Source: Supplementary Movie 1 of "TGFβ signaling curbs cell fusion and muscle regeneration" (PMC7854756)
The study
The authors grow primary myoblasts (muscle precursor cells) from satellite cells of adult mouse hindlimb muscle, induce them to differentiate in low-serum medium, and test what TGFβ signalling does as they form multinucleated muscle cells.

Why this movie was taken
It is the untreated control for the early differentiation period; a companion movie shows cells given recombinant TGFβ1 protein. Wild-type cells were seeded at 10,000 cells/cm2, sparse enough to follow individual cells. Single-panel brightfield view in grey, with no fluorescent marker, so nothing reports cell identity or differentiation state. Filming began 12 h after differentiation was induced and lasted 12 h. The methods give a ×10 objective and one image every 15 min; the file has about 65 distinct frames, more than that predicts, so the exact time per frame is uncertain. No clock is printed. The white bar at lower right is 400 µm.

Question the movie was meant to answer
How do untreated myoblasts behave during early differentiation, in their movement and in their encounters with neighbouring cells?

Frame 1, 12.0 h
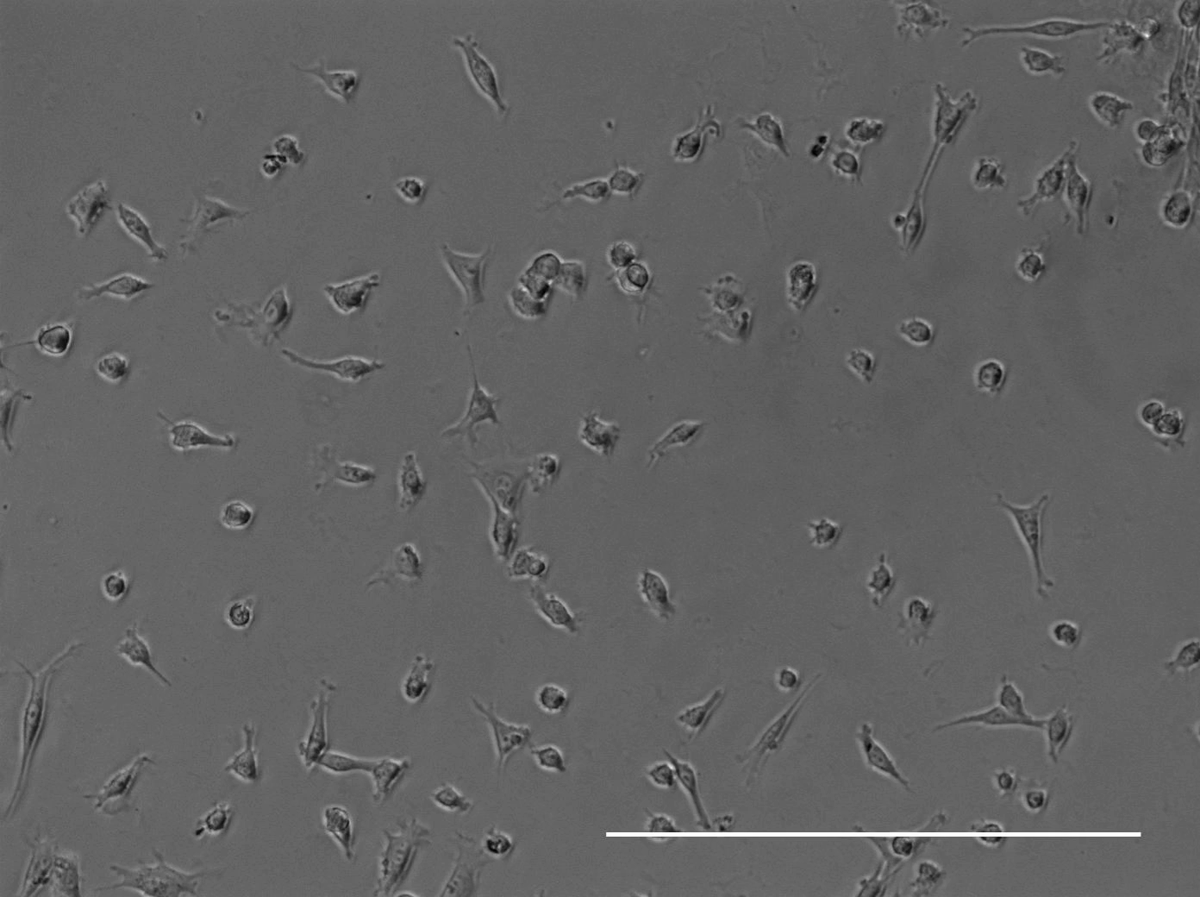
These are primary myoblasts, the progeny of muscle satellite cells, caught on their way from dividing precursor to multinucleated muscle cell. In low serum, myoblasts are known to leave the cell cycle, switch on myogenin and other muscle genes, elongate, migrate and adhere to one another, partly through N- and M-cadherin, either of which can be missing without stopping fusion [PMC4728358]. They finally merge their membranes, with Myomaker and Myomerger driving fusion and actin remodelling supporting it [PMC5793351]. TGFβ can act on several of these steps, so this untreated culture sets the baseline for how freely cells move and what they do when they meet.

Twelve hours into differentiation, the population is still mostly single cells in mixed shapes. Some are compact and rounded, either weakly attached, dividing or dying; others are spindle-shaped or triangular, with thin processes and spread, ruffled edges that suggest active crawling. A few are already stretched beyond 100 µm, probably further along in differentiation, though no marker confirms this. Open substrate separates most cells, yet pairs, short chains and a tight cluster of rounded cells already exist. Outlines remain visible between many of these neighbours, so they are best read as contacts; a still brightfield image cannot show whether any have fused, or which cells are moving.

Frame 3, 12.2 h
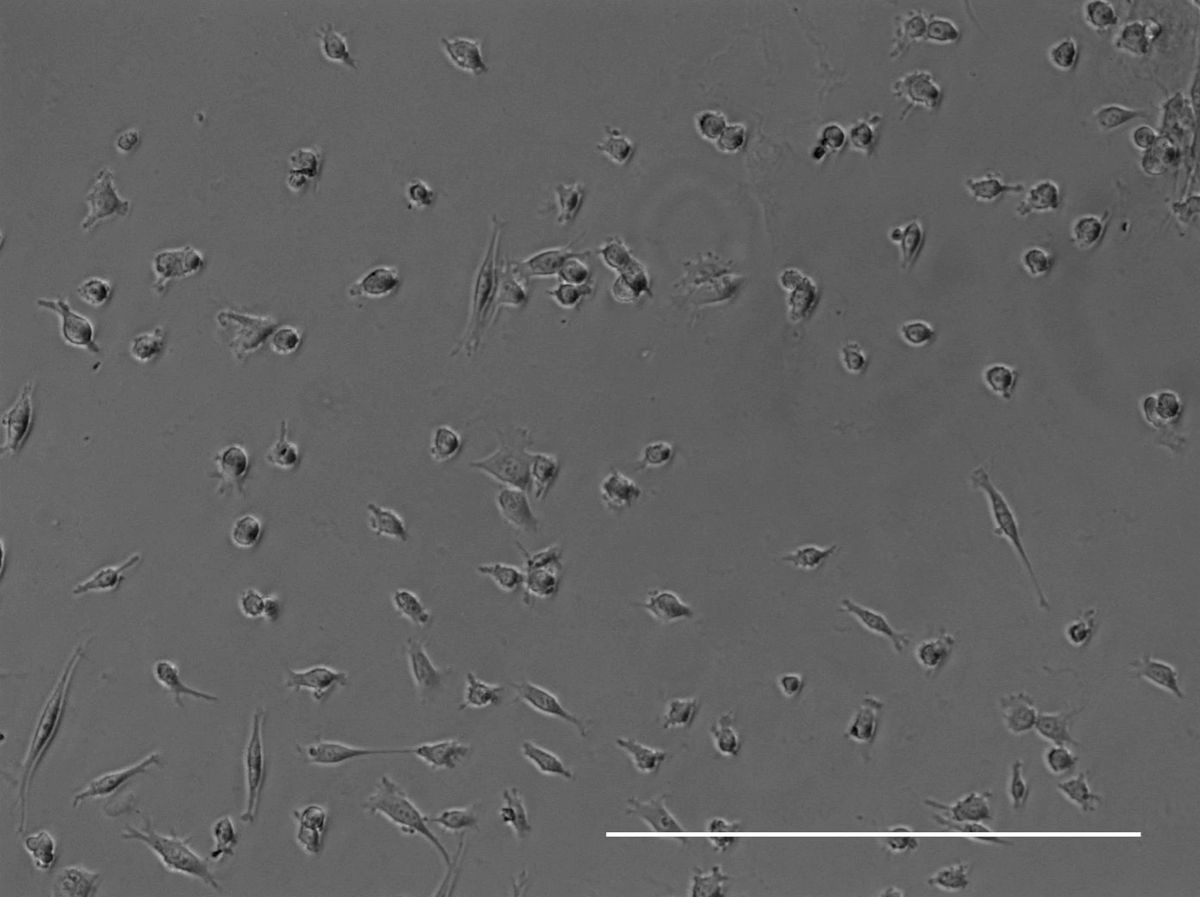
Over this first short interval the myoblasts prove highly motile and their contacts easily reversed. Cells over much of the field have shifted and reshaped, while a few, such as the very long cell near the lower left edge, stayed almost in place. A pair that had been bridged by a long process in the upper right is no longer connected, so that contact was adhesion rather than fusion. The tight cluster of rounded cells has loosened and some of its members are now spreading, which shows they were viable and that rounding can be temporary. Beside them lies a spindle about 100 µm long, possibly the former triangular cell stretched out, though cells move too far between frames to be sure.

Changes this fast probably reflect actin-driven protrusion, myosin contraction and adhesion turnover rather than new muscle gene expression. Cells are meeting and parting; no fusion is evident.

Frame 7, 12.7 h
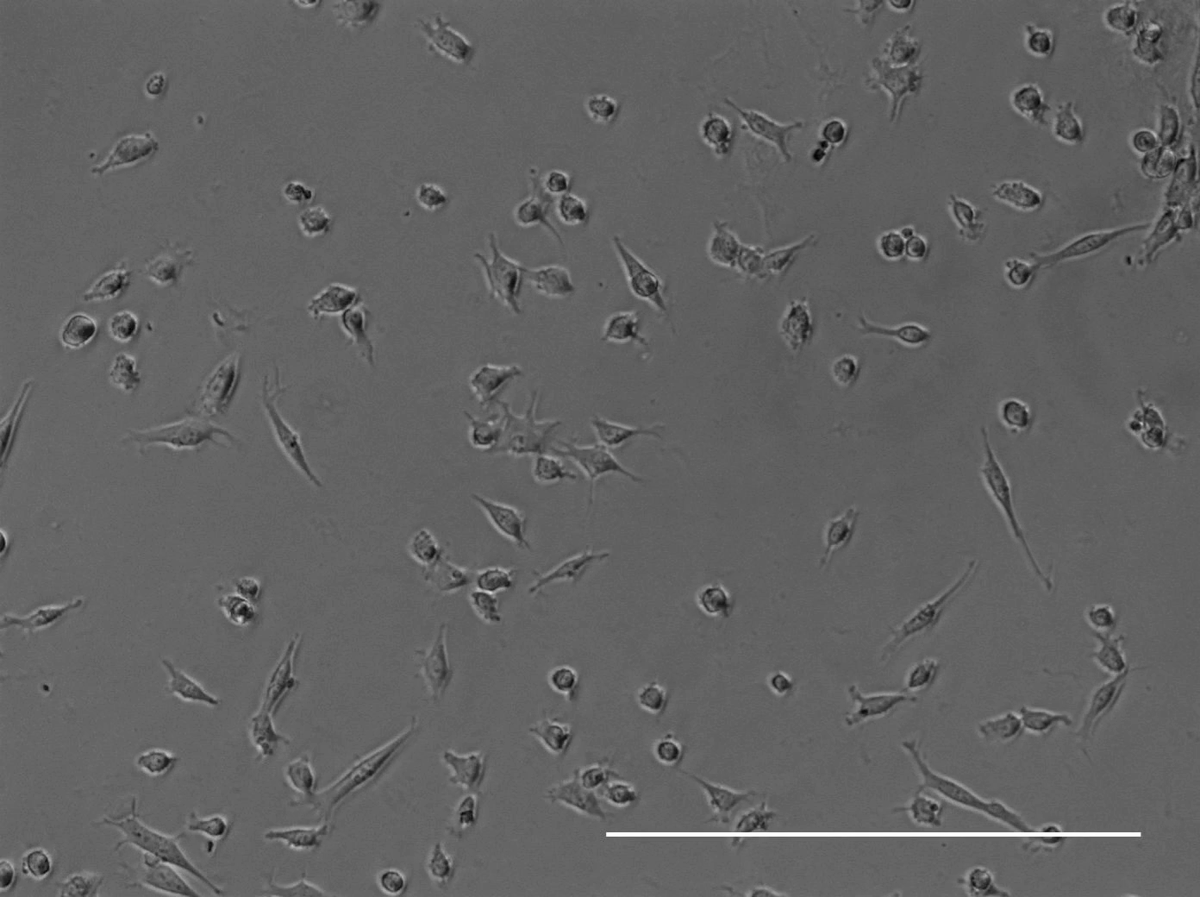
Contact between these myoblasts remains provisional: within half an hour groups assemble, join and break apart. Near the centre, the crowd around a long spindle strings out into a chain, which then disperses into single cells and small groups. Just below, two neighbouring groups become linked by elongated cells and separate again, each still holding several cells with distinct outlines. The long process joining two cells in the lower left is also lost. Probably adhesions are forming but yielding to crawling forces before the membranes can progress to fusion.

Cell length is similarly changeable. The very long lower-left cell, first in place, has now left or retracted, so neither its length nor its stillness marked a settled state. By contrast, the roughly 120 µm spindle on the right has hardly moved. Near the right-edge cluster, a spindle, probably the shorter one seen nearby earlier, now reaches the cluster at one end and touches a round cell at the other. That is contact, with no evidence of fusion.

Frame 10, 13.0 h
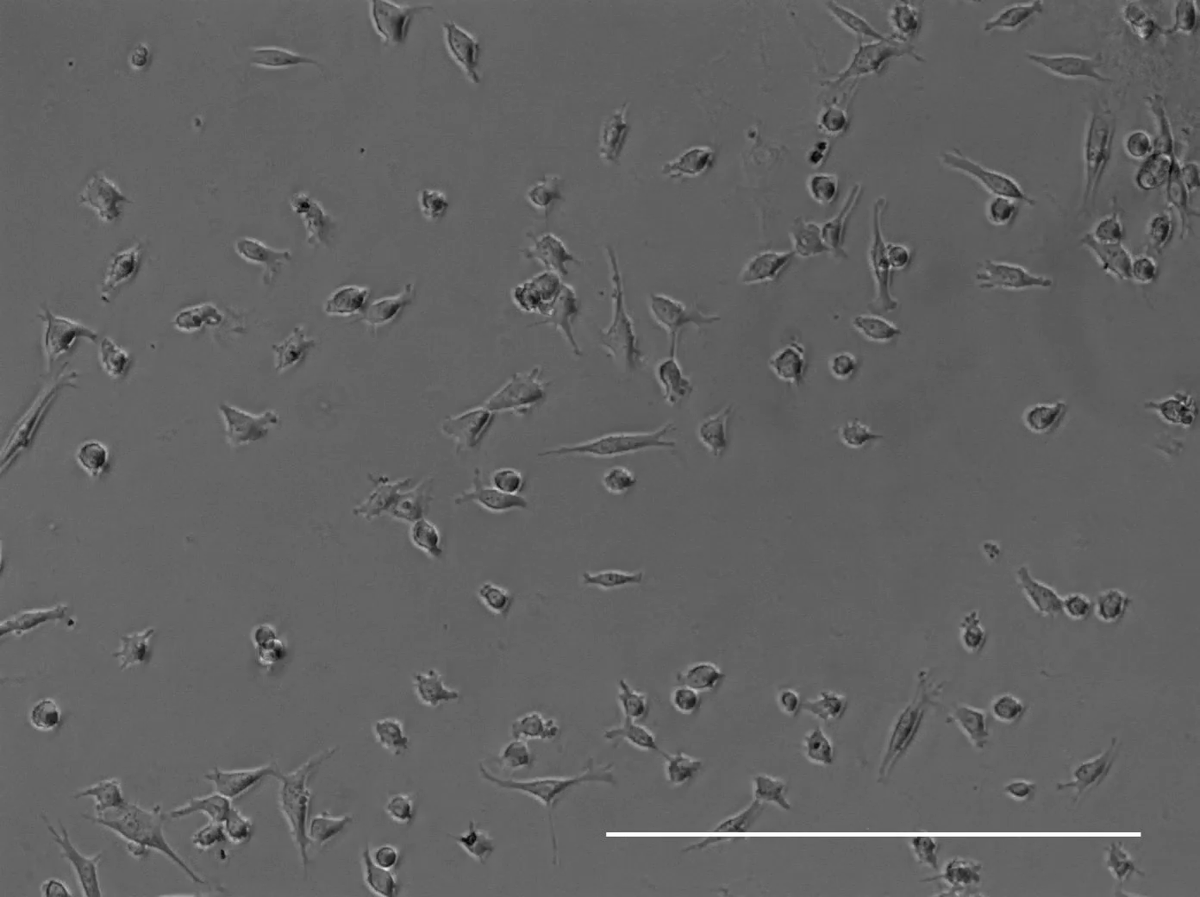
Contact is still not holding these myoblasts together, and elongation still does not hold them in place. The central group first kept its contacts, with one cell reaching a slender process toward a small neighbour, then broke up, leaving a touching pair and a separate spindle about 100 µm long. At the right-edge cluster, the bridging spindle stayed attached for part of the interval, but the bridge is now gone while the cluster persists. The 120 µm spindle on the right, until now nearly stationary, also disappeared from its site after a second long cell approached it. It either crawled away or shortened, so its earlier stillness was a pause.

Contacts are also forming: in the lower left, elongated and rounded cells have gathered around a large cell that has barely moved. Local adhesion may be slowing cells there, which could favour later fusion, but separate outlines remain visible. Other cells are flat with ruffled margins, consistent with continuing actin-driven crawling.

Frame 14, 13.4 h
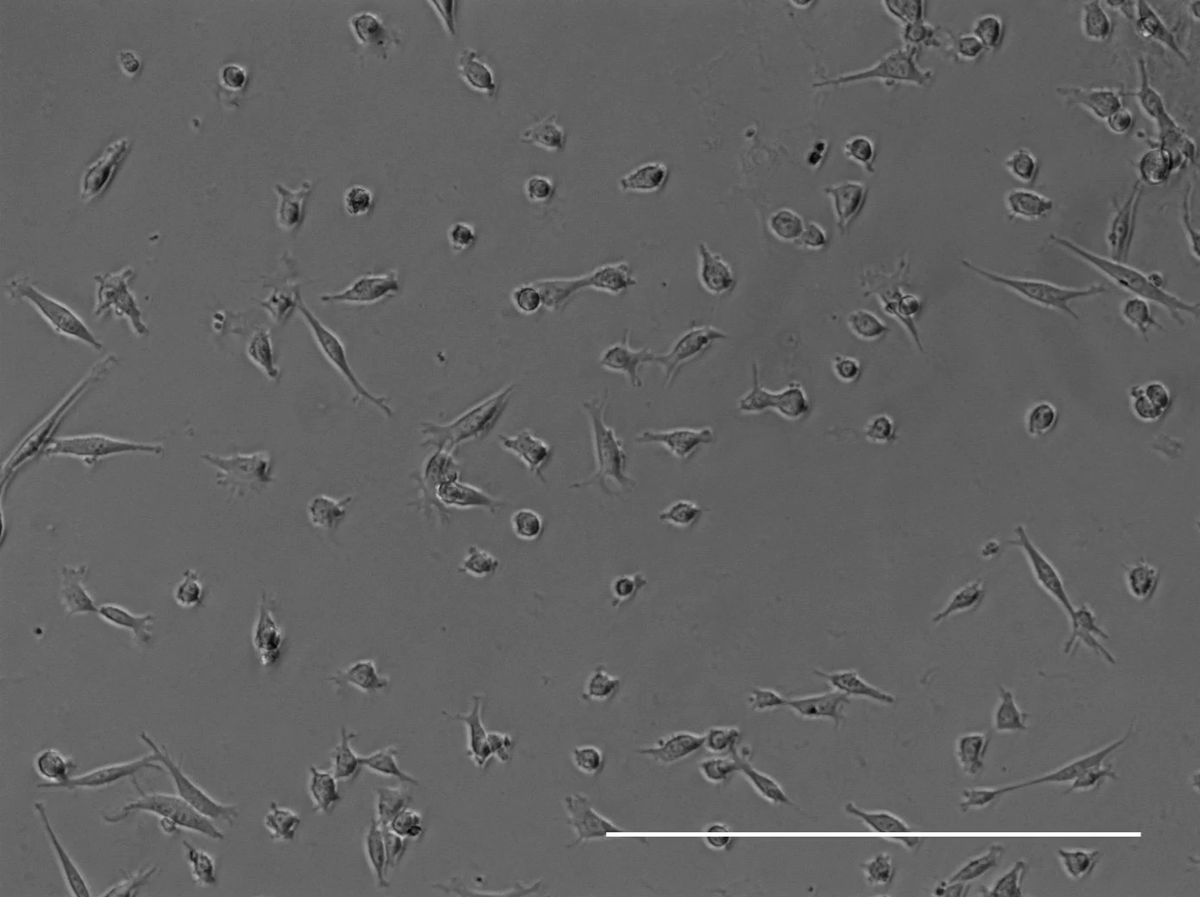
One myoblast contact now outlasts the rapid turnover: the central touching pair apparently stays together for the whole interval and gains partners. Cells from the neighbouring trio join it in a chain; some then leave, but the upper spindle still touches a cell below through a narrow, bordered junction. Adhesion here is probably holding while the edges keep ruffling, a likely prerequisite for fusion but not evidence of it.

Other contacts still fail. A long process just right of centre kept two cells connected partway through, then the link was lost. The lower-left gathering has rearranged into a few slender, overlapping cells, which weakens my suggestion that adhesion was slowing cells there.

The long cell at the left edge has stayed and now extends farther, with a spindle abutting its side. Spindles of roughly 110–125 µm also lie near the right-edge cluster. Such reshaping within minutes fits cytoskeletal polarization; whether it reflects differentiation cannot be told without a marker.

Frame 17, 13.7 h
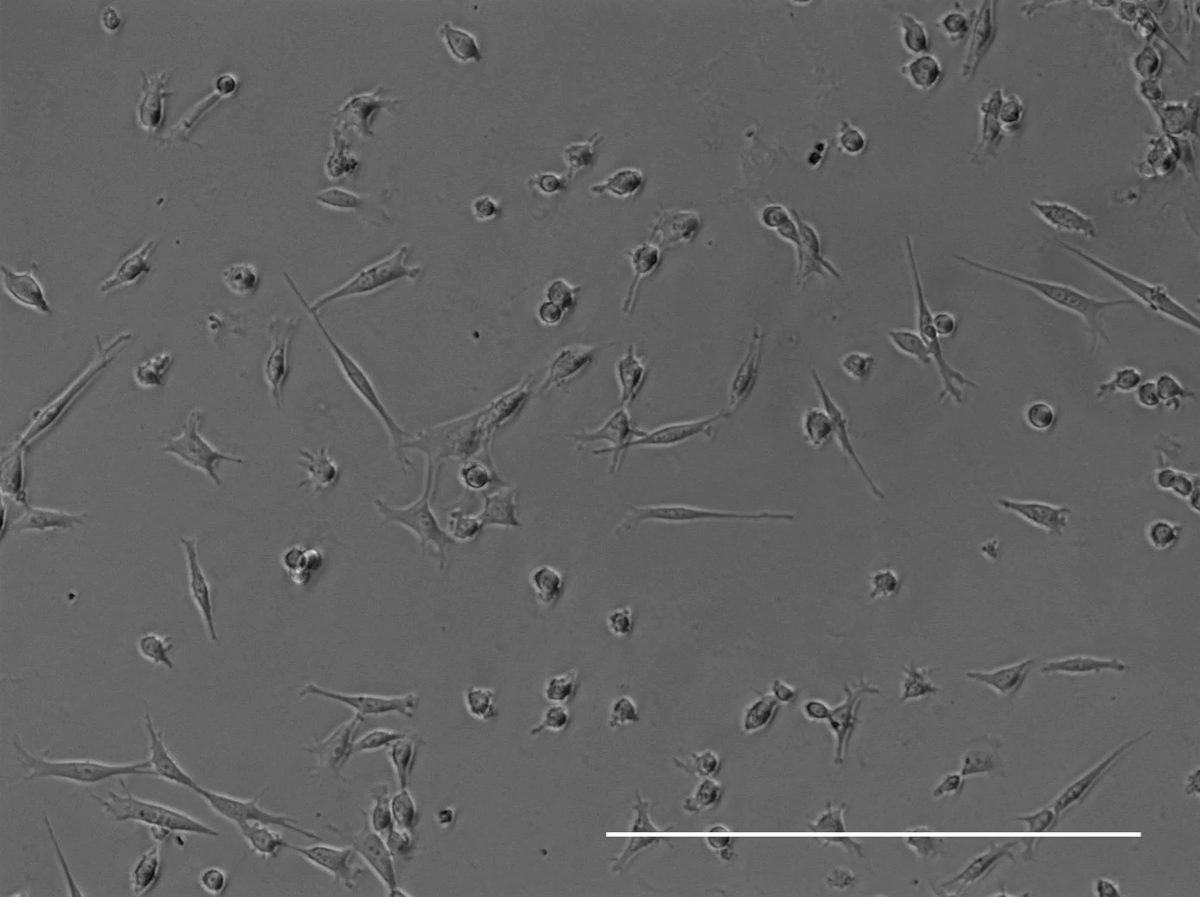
The myoblasts are now building contacts faster than they lose them in the centre. The bordered pair I noted earlier has become the hub of a branched group. Its upper cell stays in place and spreads, and a slender process still joins it to the cell below as the two bodies move apart, so this adhesion bears stretching. A long spindle extends from about 110 to 165 µm until its tip reaches the hub. At its other end, one neighbour leaves and another spindle touches it. A further elongated cell now lies end to end with the hub, where the border is hard to trace; overlap, close adhesion or early fusion could each explain that.

In the lower left, slender cells whose contact held have become part of an end-to-end chain, so I discounted adhesion there too soon. Such alignment often precedes fusion in myoblast cultures, but none is demonstrated here. Elsewhere contacts still fail: the spindle and its small partner on the lower right have separated.

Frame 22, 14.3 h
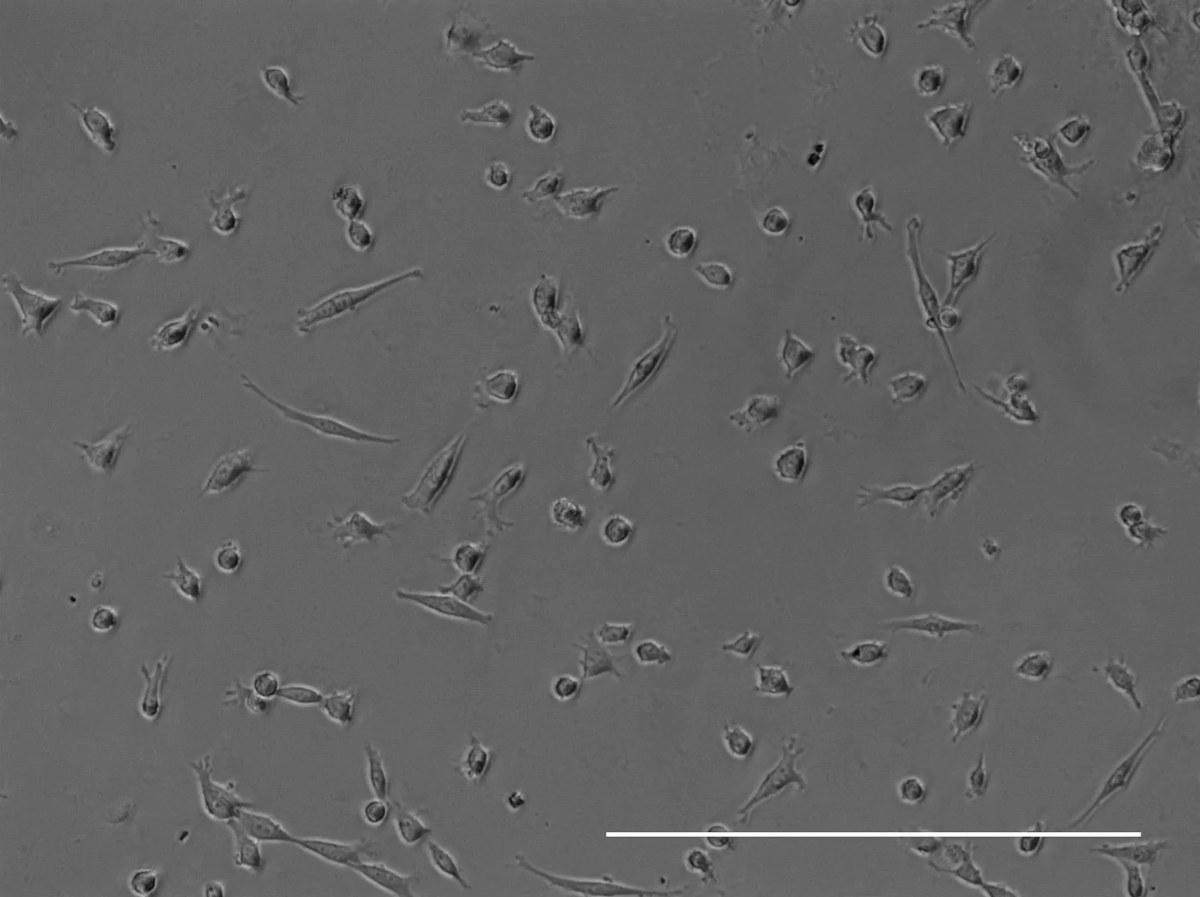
The central myoblast hub comes apart in about half an hour, so even an adhesion that bore stretching was still reversible. The broad hub cell first kept several neighbours. The group then narrowed into spindles joined in a chain, and these have since separated. The hard-to-trace border in my last note was therefore probably overlap or adhesion, since no large merged cell remains there.

Elongation is just as reversible, and it does not need a neighbour. Right of the former hub, a spindle with nothing attached stretches from about 125 to 160 µm, touches two compact cells at one tip, and is gone from its site within about 15 minutes. The 165 µm spindle apparently lost its grip on the hub, shortened to about 75 µm and re-extended to roughly 130 µm. Such speed fits cytoskeletal protrusion and contraction rather than progressive differentiation. The long left-edge cell has also left, while the roughly 100 µm spindle above the former hub stays almost in place.

The lower-left chain broke into broader cells and small groups, but an end-to-end chain of about four cells now stands just above. Re-adhesion may thus offset loss locally, giving repeated opportunities for fusion; none is demonstrated.

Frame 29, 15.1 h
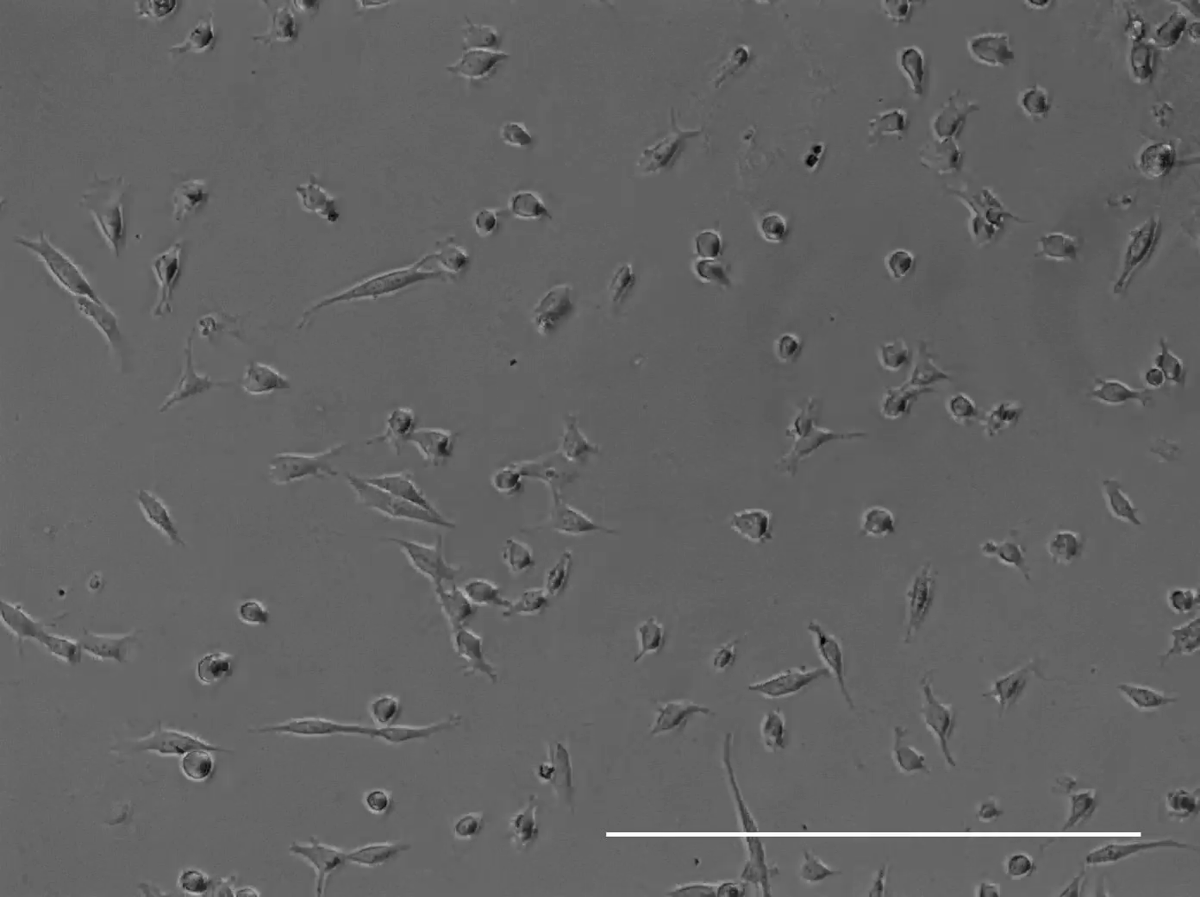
The myoblasts are again replacing lost contacts with new ones, and some now join along their sides. Near the former hub, two cells come to lie lengthwise against each other and hold that position over the later part of the interval. Close parallel alignment gives adhesion molecules a longer contact zone, which probably favours fusion, but the border between these two remains visible. Just below, a loose group rearranges into a branched chain.

Other partners also hold briefly. The spindle above the former hub shortened to about 75 µm, re-extended, and has since kept a small cell at its tip. Further down, two spindles remain linked by a narrow bridge, spanning roughly 155 µm together with a rounder cell alongside. The bridge could be close adhesion or early fusion.

Turnover continues nonetheless: the lower-left four-cell chain dispersed, and the 130 µm spindle reached about 160 µm, touched a rounded cell, then left or retracted. The upper-right cluster's long bridge is also gone.

